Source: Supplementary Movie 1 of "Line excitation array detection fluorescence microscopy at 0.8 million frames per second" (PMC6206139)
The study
The authors build a microscope that sweeps a 488 nm excitation line with an acousto-optic deflector and detects emission with a linear array of photomultiplier tubes (PMTs). They use it as a 3D flow cytometer for C. elegans pushed through a microfluidic channel at about 1 m/s.

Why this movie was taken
It shows how one animal's volume is captured. The worm is a polyglutamine protein-aggregation model (apparently polyQ40, late L4; the movie description does not name the strain) with YFP-tagged polyglutamine protein expressed in body wall muscle cells (green). Left, white outline: the x-y cross-section, one frame every 1.25 µs from 14 PMT elements. Right: x-z images from PMT #4 (red outline), #6 (green) and #8 (blue), each recording a different section of the sample; z is the flow direction. Coloured ticks on the x-y panel probably mark these elements. There are 631 frames; the printed clock runs from 0 to 787.50 µs. Playback is 16,000 times slower than real time. Scale bar 50 µm.

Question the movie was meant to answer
How is the fluorescence distributed along the animal, and how do the images from the three PMT elements compare?

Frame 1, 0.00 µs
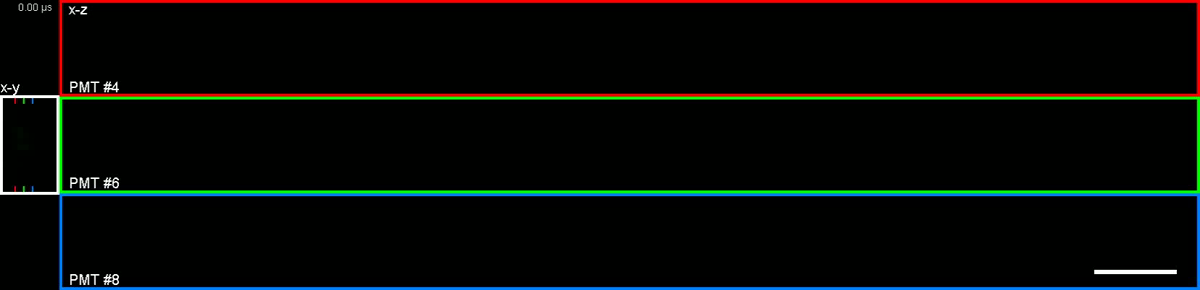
The system is a single C. elegans, apparently a late L4, whose body wall muscle cells make YFP-tagged polyglutamine. In C. elegans generally, 95 of these muscle cells lie just beneath the hypodermis in four longitudinal quadrants, two dorsal and two ventral, and their contractions bend the body. Polyglutamine of about 40 residues sits near the aggregation threshold in this muscle: other work shows it starts out diffuse in the cytoplasm, then collapses into dense, immobile foci as the animal ages and protein folding capacity falls. YFP therefore reports both where the muscle lies and, by how it is concentrated, whether the protein is soluble or aggregated.

The whole record lasts under a millisecond, far too short for muscle contraction or aggregate growth. The animal is effectively frozen, so time here stands for position along its body as flow carries it through the excitation line. The three PMT elements should sample different sections, which may separate muscle quadrants and show where foci lie.

At 0.00 µs the x-z sections contain no muscle signal, and the cross-section is nearly dark, with at most a trace of YFP. Probably the animal's tip, where muscle is thin, is only arriving; which end leads cannot yet be told.

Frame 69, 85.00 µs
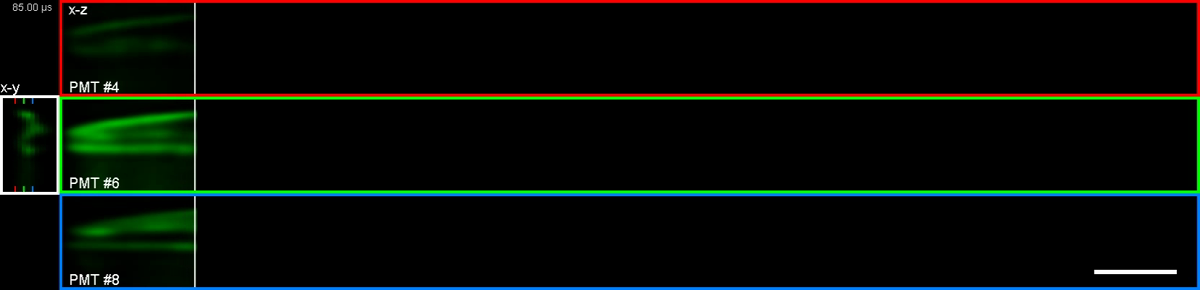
The first 80 or so micrometres of the animal have now crossed the excitation line, and its body wall muscle resolves into separate longitudinal bands that spread apart as the body widens from its tip. In PMT #6, YFP-polyglutamine fills two closely spaced bands by 15 µs, then three, with the outermost pair diverging. These probably belong to different muscle quadrants.

PMT #6 catches the muscle most strongly, #8 less and #4 only faintly. As the middle band fades in #6, the neighbouring band in #8 broadens, suggesting that this muscle shifts into another section, in step with the cross-section changing from a compact pair into a bent chain.

The signal is mostly continuous along the bands, so much of the protein here looks diffuse, although blur could hide small foci. The elongated bright patch near the tip in #8 could be concentrated protein or simply muscle crossing that section. Strong YFP so close to the tip makes the thin-muscle idea less likely and may favour the head leading, but this is unproven.

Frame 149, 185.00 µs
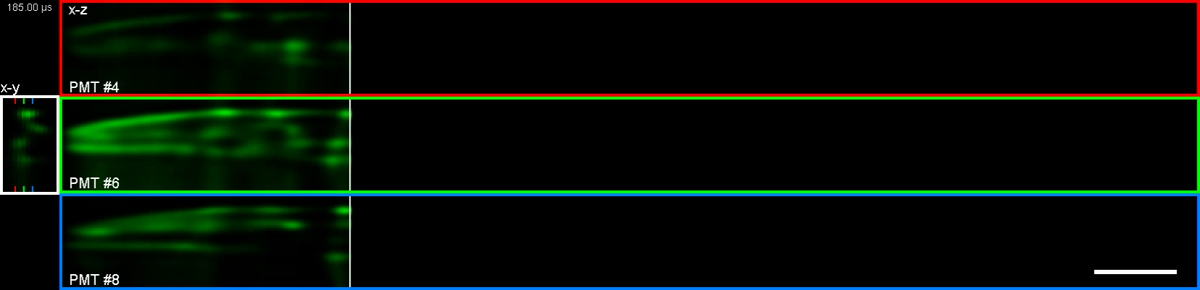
Behind the tip, the body wall muscle changes from evenly filled bands to a beaded pattern, which suggests that more of its YFP-polyglutamine is concentrated in foci. Along the outermost band in PMT #6, bright spots pass at roughly 105, 137 and 182 µs, some 30–45 µm apart, and the muscle between them dims, especially before the last. Foci that draw soluble polyglutamine out of the surrounding cytoplasm would produce this pattern. Thick muscle cell middles alternating with tapered ends could also contribute, and the images cannot resolve individual cells.

The sections now complement each other. At about 150 µs, #4 and #8 each catch a bright spot at a similar level along the body but about 9 µm apart laterally, so these are probably separate deposits in different muscle quadrants. Between about 172 and 182 µs, #6 catches three spots, and two of them match spots in #8, so each probably spans both sections or blurs between them.

The mostly diffuse distribution noted earlier therefore applies only to the leading region.

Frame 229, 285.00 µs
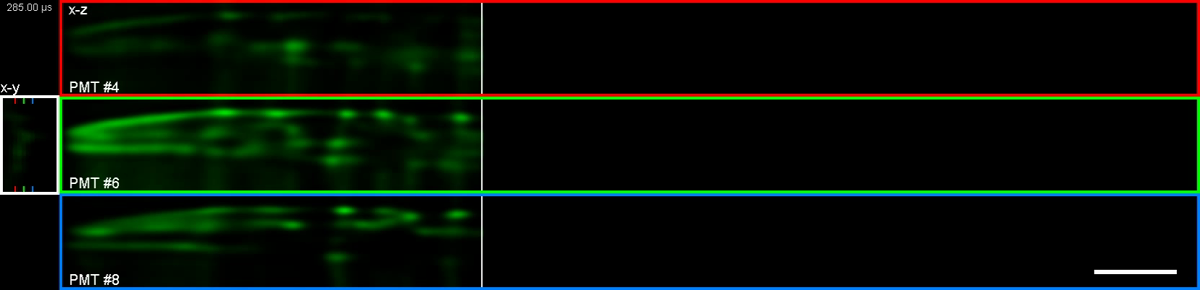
The next roughly 80 µm of body continues the beaded pattern, with YFP-polyglutamine concentrated in compact deposits and weaker signal in much of the muscle between them. Along the outermost band in PMT #6, new spots pass at about 210 and 270 µs, only about 23 µm and then nearly 50 µm apart; flow probably carries the body more slowly here, near 0.8 µm per µs against about 0.95 at first, so equal times are not equal lengths. Such uneven spacing fits aggregates better than regularly repeating muscle cell middles, though it does not exclude the latter. The cross-sections at 250 and 285 µs carry well under half the signal of the stretches around 230 and 270 µs, but weak spots remain in several bands. The muscle between deposits therefore keeps some protein. Depletion by foci would dim it this way, and so would thinner muscle.

In PMT #8, two strands converge on a bright spot near 230 µs, and a thinner, dimmer strand continues farther inward. These are probably neighbouring spindle-shaped muscle cells overlapping at their ends, although a twist of the body could look similar.

The 210 µs deposit lies mainly in #6, the 230 µs one mainly in #8, and the 270 µs one appears in both. On the opposite side of the body, #6 also catches two dimmer spots near 233 and 259 µs. PMT #4 catches only broad, faint patches, perhaps blurred muscle from another quadrant.

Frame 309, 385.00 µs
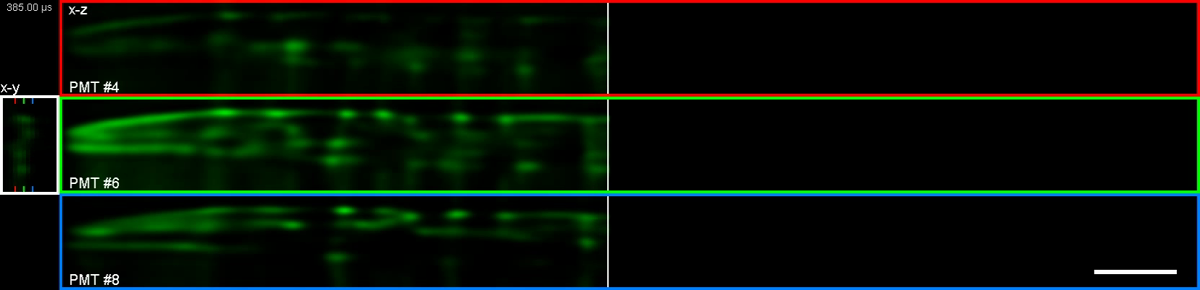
Body wall muscle along this next stretch of roughly 75 µm keeps aggregated and diffuse polyglutamine side by side. A bright deposit in the outermost band passes at about 305 µs in both PMT #6 and #8. It runs straight into a smooth strand that stays filled for some 50 µm in #6, more faintly in #8. Here much of the protein is probably still soluble, so my earlier idea that foci drain the surrounding muscle does not hold everywhere. Aggregation in polyQ40 animals is known to differ between groups of muscle cells (PMC3816611), which could explain this, although no cell borders are resolved.

A separate deposit passes near 320 µs on the opposite side of the body, nearly 30 µm across from the outer strand. It appears in #6 and more faintly in #4 but not #8, so it lies toward the #4 side and in a different quadrant. The cross-section then keeps little beyond the outer strand at 350 µs.

Near 370 µs several quadrants contribute at the same level: the cross-section shows about four patches, two caught by #8 and two between #4 and #6, and its total YFP is among the highest of the record so far. The haze across the body in #6 here is partly smear, since it continues past the muscle, so it need not be soluble protein.

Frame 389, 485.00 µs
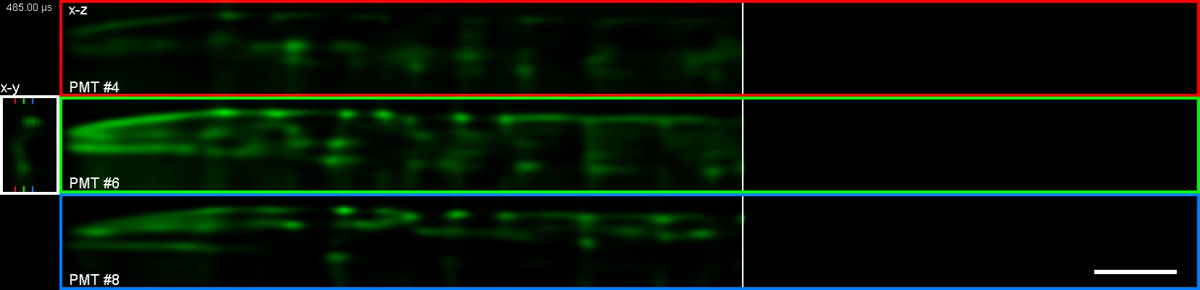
Muscle in this next stretch of about 85 µm still holds both diffuse and concentrated polyglutamine, but neighbouring strands now differ clearly. The smooth outermost strand that began at the 305 µs deposit stays filled in PMT #6 until about 455 µs, more than 110 µm in all, with one swelling near 430 µs before it fades. That is long enough to probably involve more than one muscle cell, so soluble protein may persist across several neighbours.

In PMT #8, an inner strand runs beside the outer one and is beaded at about 405, 430 and 455 µs. At 430 µs both strands brighten together. These could be the two staggered cell rows known to make up each quadrant, with foci or overlapping cell ends as beads.

Another compact deposit passes near 465 µs on the opposite side of the body, in #6 and as a blurrier patch in #4 but not #8. It is therefore probably in a different quadrant, nearer the #4 section.

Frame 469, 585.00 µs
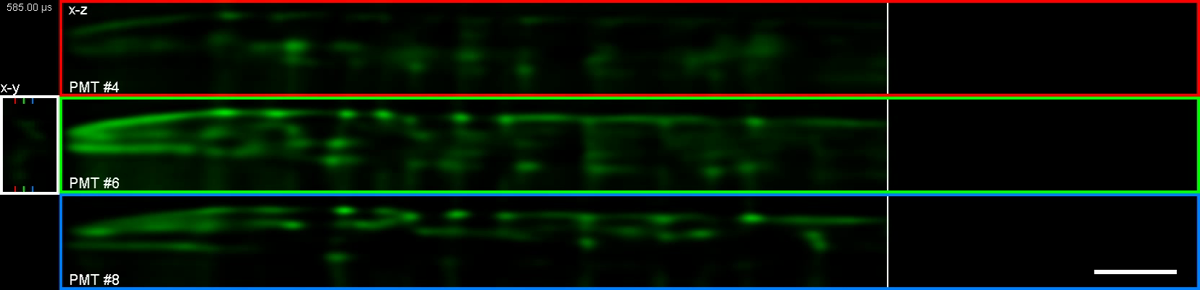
The body wall muscle in this stretch of nearly 90 µm shifts from compact deposits to a long, smooth strand, again showing aggregated and probably soluble polyglutamine side by side. Near 492 µs a bright deposit passes in the outermost band of PMT #6 and #8. Level with it lie a dimmer spot on the opposite side of the body in #6 and a broad patch in #4, so several quadrants probably contribute. The outer strand behind it stays filled for about 60–65 µm in #8, and in #6 brightens only after about 535 µs. It probably shifts slightly between sections, and both channels dim by 585 µs. This repeats the deposit-then-strand arrangement seen at 305 µs.

At about 530–540 µs, #8 catches a two-lobed deposit slanting inward, almost absent from #6. It could be two adjacent foci, or an obliquely placed muscle cell.

PMT #4 carries little signal after about 510 µs. The outer band also drifts slightly inward, as expected if the body is starting to taper, though a gentle bend would look alike.

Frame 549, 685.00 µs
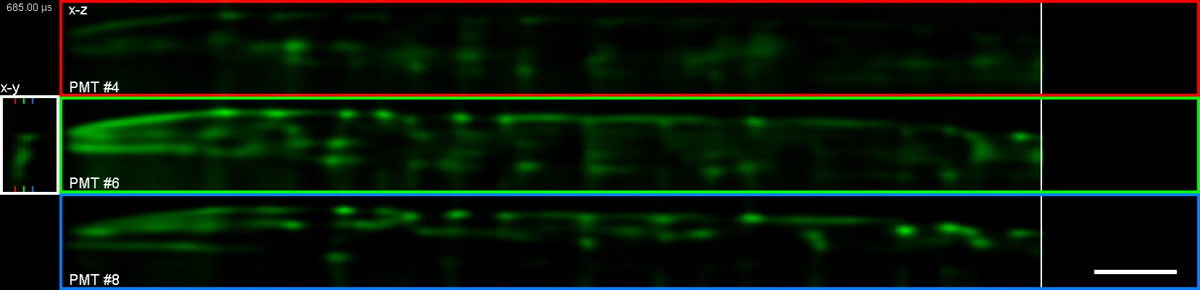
The muscle bands draw inward over this stretch of about 90 µm, and YFP-polyglutamine becomes clumped again after the smooth strand. PMT #8 catches compact deposits near 597, 627 and 645 µs and another near 672 µs. The second and third are bridged into one slanting chain, while little signal lies on either side of that chain. They are probably aggregates, and their uneven spacing of about 17–27 µm fits that, though thick or overlapping muscle cells remain possible. The 672 µs deposit appears in both sections and is brighter in #6.

In PMT #6, the outer strand curves toward the body's middle and ends in a broad patch near 645 µs. This lies level with the compact #8 spot, and the cross-section joins the two obliquely, so they may be parts of one slanting muscle. A deposit on the opposite side passes near 626 µs, and muscle nearer the midline follows. The quadrants therefore seem to be converging, which supports the taper suggested earlier, although a bend or twist remains possible.

With almost 600 µm scanned, the far end is probably near. Its patchier muscle contrasts with the evenly filled leading end. In standard polyQ40 animals head muscle resists aggregation more than the rest of the body wall (PMC3816611), so this weakly favours the tail trailing.

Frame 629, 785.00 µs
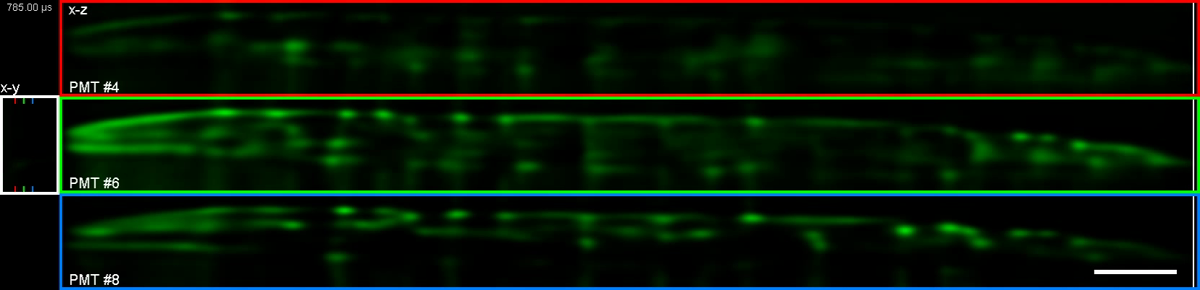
The animal's trailing end has now crossed the excitation line, and its muscle quadrants converge to a point, confirming that the body was tapering. In PMT #6, compact YFP-polyglutamine deposits pass near 688 and 709 µs. From the second, a smooth strand runs inward for some 50 µm, probably holding soluble protein: the deposit-then-strand arrangement again. A spot in another band passes near 720 µs. The bands merge in a brighter patch near 760 µs, then fade to a thin point, leaving the cross-section almost dark by 785 µs. PMT #8 catches the same outer deposits and strand more dimly, while #4 shows two faint bands meeting at the same level.

This slender, fading end contrasts with the strongly and evenly filled leading end, so the tail probably trails. The aggregate pattern agrees, since head muscle is the more resistant to aggregation in standard polyQ40 animals, although other genetic backgrounds reverse this (PMC3816611). The tail's tip generally extends beyond the muscle, so the roughly 680 µm of labelled body may slightly understate the animal's length.

Along the whole animal, #6 gives the fullest view, #8 separates deposits on one side, and #4 adds blurrier muscle on the other.

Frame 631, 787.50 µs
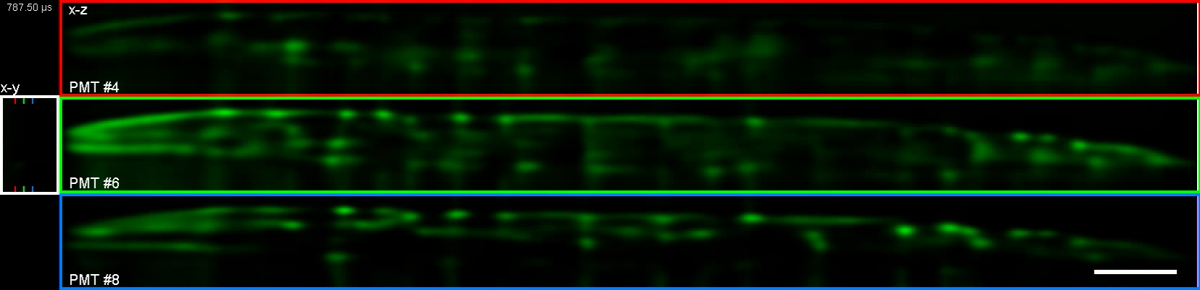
The animal's labelled muscle has finished passing: the last 2.5 µs, about 2 µm of travel, adds no new YFP-polyglutamine behind the tapered end, and the cross-section stays dark. The unlabelled tail tip may still be in the excitation line, since without muscle YFP it would be invisible here.

The completed record shows one animal holding polyglutamine in two forms at once. The protein fills the muscle evenly at the leading, probably head, end, then mixes compact deposits with smooth strands along the rest. Such a mixture fits a late L4 partway through aggregation, although one passage cannot show how any deposit formed. Without resolved cell borders or a test of mobility, some spots could still be thick or overlapping muscle cells. Deposits that appear in one PMT section but not another probably lie in different quadrants, so any single section would undercount them.

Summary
Body wall muscle of one C. elegans, probably a late L4, carries YFP-polyglutamine past the excitation line. The passage lasts under a millisecond, so the animal is effectively frozen and time reads as position along its body. The scale is not constant: the scan covers about 0.95 µm per µs near the leading end, under 0.8 in mid-body and about 0.9 near the trailing end, probably because flow speed varied. Muscle appears soon after 0 µs as evenly filled bands that diverge as the body widens, consistent with largely soluble protein. From about 105 µs the bands become beaded, with compact deposits and dimmer muscle between them, probably aggregates. Aggregated and diffuse protein then coexist: deposits near 305 and 492 µs each run into smooth strands, the first filled until about 455 µs. Between about 597 and 672 µs deposits dominate again in PMT #8. The muscle bands converge and fade by 785 µs at a slender end, probably the tail, giving roughly 680 µm of labelled body. In other work, polyglutamine near 40 residues collapses into foci with age. This animal shows a mixed state, but the record cannot show how any deposit formed.

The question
The movie answers this partly. Distribution along the body is clear: the completed sections at 787.50 µs show a smooth leading region, then uneven deposits mixed with filled strands, then converging muscle at the trailing end. The sections also differ clearly. PMT #6 gives the fullest view, #8 resolves compact deposits along one side, and #4 carries faint, broad signal. The 185 µs frame shows a deposit level shared by #6 and #8, while the 320 and 465 µs deposits, on the opposite side of the body, appear in #6 and #4 but not #8. Most deposits probably belong to particular quadrants. Quadrant identity, individual cells and aggregate status remain unresolved, and blur between neighbouring elements makes deposit counts uncertain.

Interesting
First, the leading muscle, probably in the head, stays evenly filled for about 100 µm. This agrees with other work, in which head muscle of standard polyQ40 animals resists aggregation more than the rest of the body wall, while the DR1350 wild background reverses the order (PMC3816611). Why it resists here, through better folding, lower expression or later onset, is a guess. Imaging many age-matched animals with a head marker, and measuring mobility by FRAP (fluorescence recovery after photobleaching), would test it.

Second, smooth strands run on directly from deposits near 305, 492 and 709 µs. A deposit may form at one cell's end while its neighbour stays soluble, or growing foci may not yet have drained their own cell. Confidence is low to moderate, as chance and blur remain possible. Confocal imaging with a muscle membrane marker, followed over days, would separate these.

Third, PMT #8 deposits between 597 and 672 µs lie about 17–27 µm apart. The 95 muscle cells in four quadrants (PMC3096668) average roughly one cell per 28 µm of quadrant over this length, so the deposits could mark about one site per cell, or simply thick cell middles. Confidence is low, because the spacing is uneven and two deposits are joined. A diffuse YFP control, such as a short polyglutamine strain, plus labelled nuclei would decide.

